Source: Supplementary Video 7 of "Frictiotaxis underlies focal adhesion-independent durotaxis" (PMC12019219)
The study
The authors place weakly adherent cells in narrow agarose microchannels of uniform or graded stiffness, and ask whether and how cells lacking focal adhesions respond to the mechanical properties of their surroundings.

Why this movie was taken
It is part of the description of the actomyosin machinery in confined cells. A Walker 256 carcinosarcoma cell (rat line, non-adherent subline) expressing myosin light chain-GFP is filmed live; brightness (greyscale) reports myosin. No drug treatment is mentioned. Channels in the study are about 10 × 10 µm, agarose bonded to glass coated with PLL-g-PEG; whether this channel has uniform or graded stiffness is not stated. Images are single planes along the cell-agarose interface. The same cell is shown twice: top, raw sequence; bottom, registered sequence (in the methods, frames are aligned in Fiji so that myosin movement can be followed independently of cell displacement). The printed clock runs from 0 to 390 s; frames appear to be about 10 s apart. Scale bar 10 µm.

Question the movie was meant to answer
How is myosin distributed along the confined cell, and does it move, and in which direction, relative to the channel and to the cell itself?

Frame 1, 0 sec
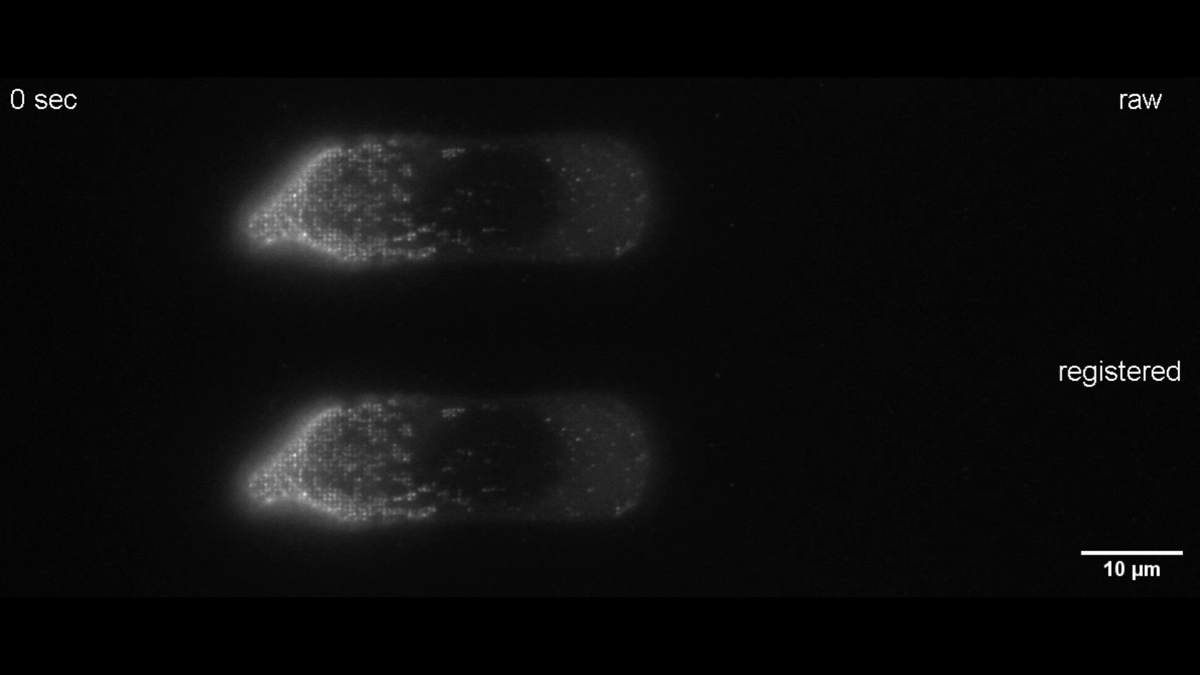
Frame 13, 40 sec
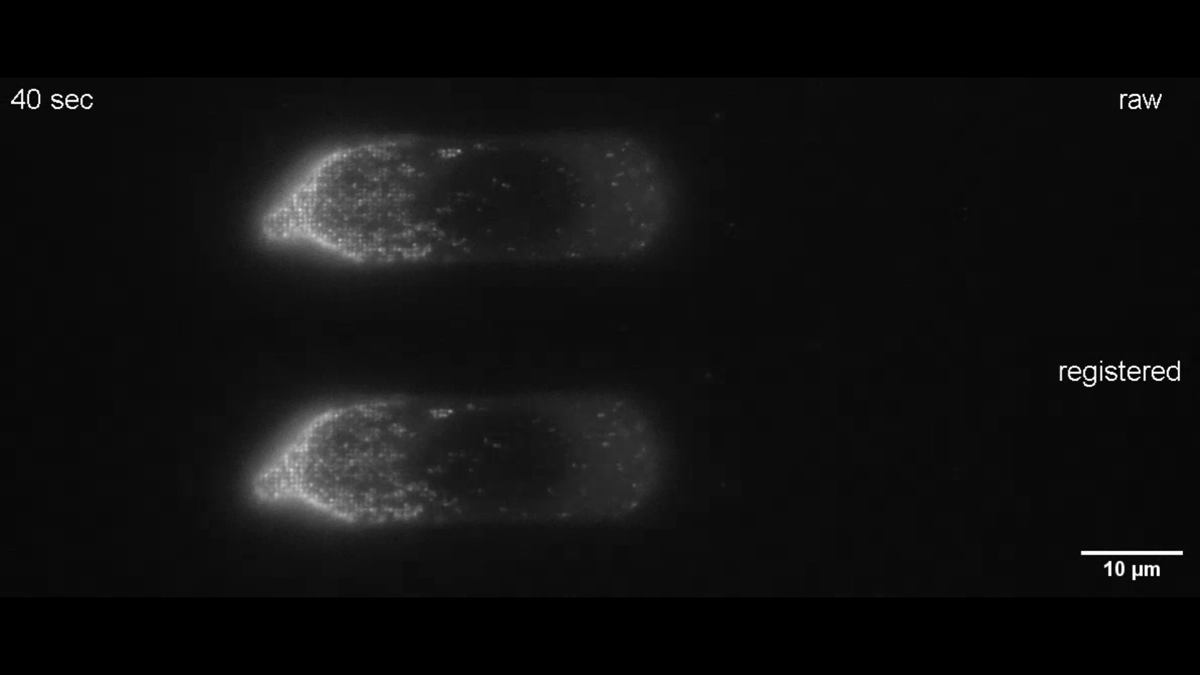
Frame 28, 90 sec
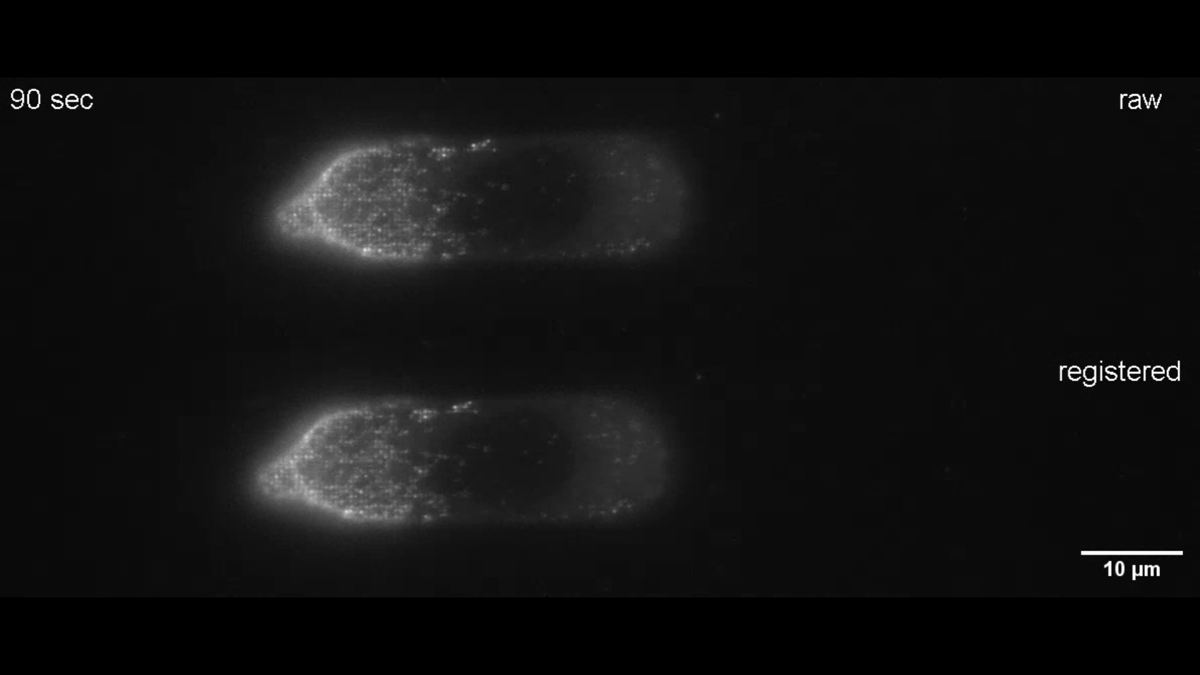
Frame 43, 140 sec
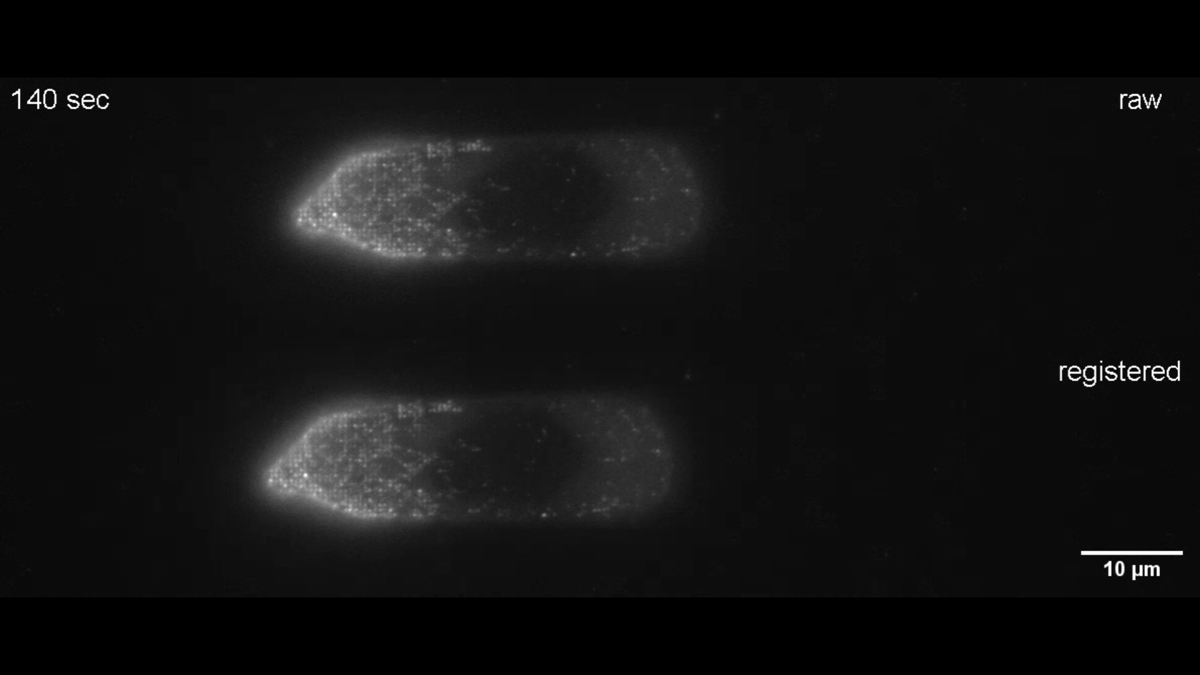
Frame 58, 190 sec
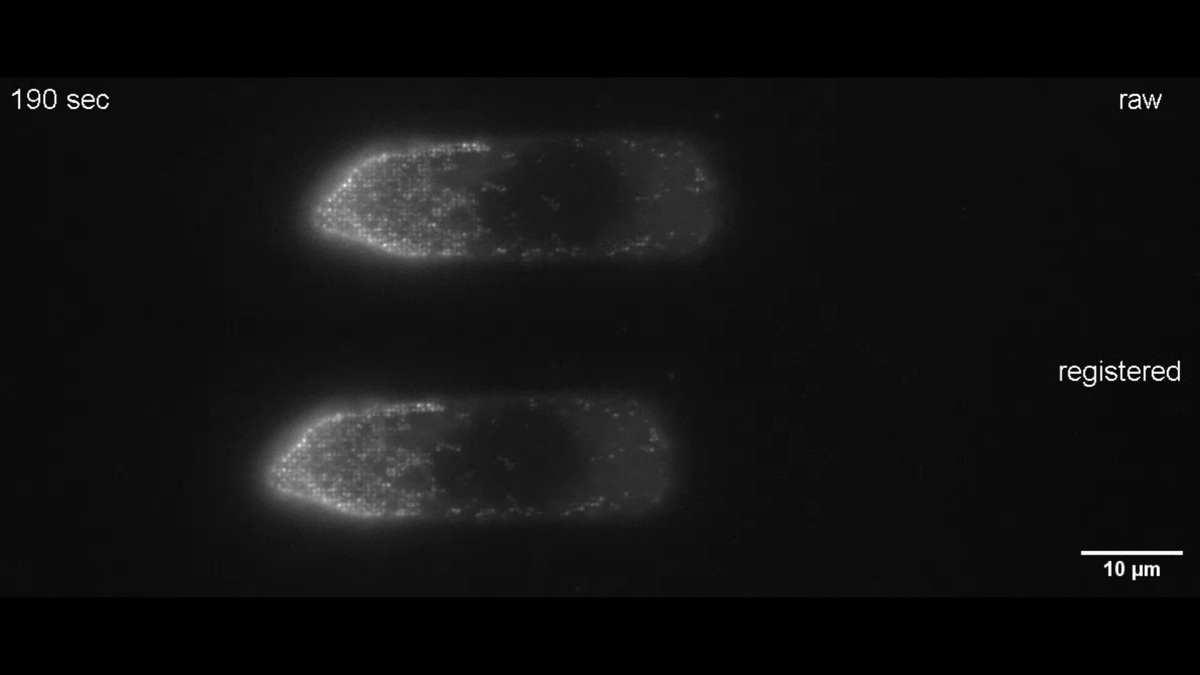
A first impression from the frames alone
Force generation and wall grip appear to sit in different cortical zones, with convergent flow between them. Seen: the densest myosin lies in the tapering rear, which mostly stands clear of the side walls and moves forward along the channel almost with the cell. Sparse clusters 15-23 µm ahead of the tip stay nearly fixed to the channel or slip slightly backward. Inference: the rear may be an engine with little friction that pulls on a myosin-poor, wall-coupled midbody acting as the clutch. A simple picture of uniform rearward flow driving motion would not predict forward flow along the channel over much of the myosin-rich zone. The convergence point would be where cortical velocity relative to the wall changes sign, and its position could depend on wall friction or stiffness. No force was measured.

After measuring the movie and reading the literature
Cell's rear slides forward; its middle nearly holds
In one non-adherent cancer cell filmed in a narrow channel, the myosin-rich rear surface slides forward with the cell while the myosin-poor middle stays almost still or slips slightly back relative to the channel, a convergent pattern already described and modelled in print for the same cell type.

A confined Walker cell crawls along its channel at just under 2 µm/min. The reader proposed that its myosin-dense rear is a low-friction engine while a sparse midbody cortex holds the wall. No force or friction was measured, and none can be from these movies, so that mechanism stays untested.

The motion is seen in this cell. Relative to the channel, cortical velocity is +1.7 µm/min near the rear tip, falls steadily, reverses at 18.7 µm (17.9-19.4), reaches about -0.3 at 22-26 µm and returns to zero near 31 µm, in all three thirds of the movie. A fixed 5-pixel grid could fake stationary clusters; after filtering, a synthetic test recovers known speeds, and the backward slip is not zero. The registered view agrees but is the same data. A bead excludes drift in the first half; later it is contaminated by the cell.

Some measurements are weaker. Tracked spots confirm the midbody, but the three at 12-15 µm are stationary where PIV gives +0.69, and too few exist behind 12 µm. The cell is near full width by 10-12 µm, so about 7 µm of full-width cortex still moves forward, and the leading few µm move forward too.

Across 4 measured cells, backward midbody slip appears in 2: this one and the gradient cell of Video 6, there with wide scatter. The uniform cell of Video 6 and the Lifeact cell of Video 8 only slow from rear to midbody.

Under the paper's force balance, uniform friction requires forward and backward slip to cancel. Here rear forward slip exceeds backward slip about sevenfold, so the rear is probably weakly coupled or out of contact. If only the 12-33 µm stretch touches, slip nearly cancels with ordinary uniform friction, so no special clutch is needed. Forward flow at the rear is also expected from standard contraction models.

The source paper describes retrograde flow. Supplementary Fig. 7b plots the rear's forward motion and backward myosin tracks in the raw kymograph of this cell without naming a convergence; Figs 5 and 6 do not add it. The authors told a reviewer that PIV was not feasible.

The idea is in print. A 2024 preprint describes flow toward a convergence zone in confined myosin-GFP Walker cells and models it with high front and very low body adhesion. Bergert's model, as reviewed, has contact-free end caps; the original could not be opened. What is left as new is a measured profile in one agarose-channel cell.

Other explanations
1. Uniform friction along the whole cell with viscous contraction (about 15%). For: it predicts forward rear flow and a sign change, so the reader's contrast holds only against a cartoon of uniform rearward flow. Against: the 7:1 imbalance, which rests on rear PIV not backed by spot tracks.
2. Pressure, nucleus or front blebs contribute to propulsion (about 10%). Not testable here; clusters at the front edge advance with it.
3. Myosin cluster turnover rather than cortex motion (about 10%). Against: clusters followed for at least 8 frames, about 70 s or more. Untested: no actin label in this cell.
4. Grid artefact makes the midbody look fixed (about 3%). Against: non-zero backward slip after filtering, synthetic test. Not tested: whether the grid is baked into the registered view, or a residual 10-px component.
5. Stage drift (about 2%). Against: bead static in the first half while the pattern is already present. Not excluded by the bead in the second half.

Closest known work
Nearest: PMC11142150 (opened), Craig et al. 2024 preprint. It describes confined Walker carcinoma cells with myosin light chain-GFP showing inward flow toward a mid-cell convergence zone, slow rearward flow at the front (-0.4 µm/min) and forward body flow (7.9 µm/min), citing Bergert 2015 and Liu 2015, and fits this with high adhesion under the front and very low under the body. Same: cell type, reporter, signs, inference. Differs: faster cell, no side-wall geometry. Left as new here: only a measured profile and sign-change position in one agarose-channel cell.
PMC9614430 (opened): review of the Bergert 2015 model, contact-free rear and front caps, uniform friction on the contact segment, and a high-friction limit with negligible lab-frame flow.
PMC4328143 (opened): Ruprecht 2015, zone of zero cortical flow in motile stable-bleb cells; zebrafish cells under agarose.
PMC6485532 (tried as Bergert 2015): not in the open collection; original not read.
PMC12019219: source, opened.

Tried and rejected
Grid lock and first-half drift as causes. Raw/registered agreement was first taken as a grid test; it is only a consistency check. A first run on other movies failed on a missing argument; the next put the Video 6 gradient cell's rear at the window limit, so that profile was discarded and redone. In the redo, gradient rear velocities (1.8-2.0) stay below the fitted tip speed (2.6), so that PIV probably underestimates fast motion. The registered view is not a true cell frame: the rear still advances about 50 px in it. Video 9 had no trackable clusters.

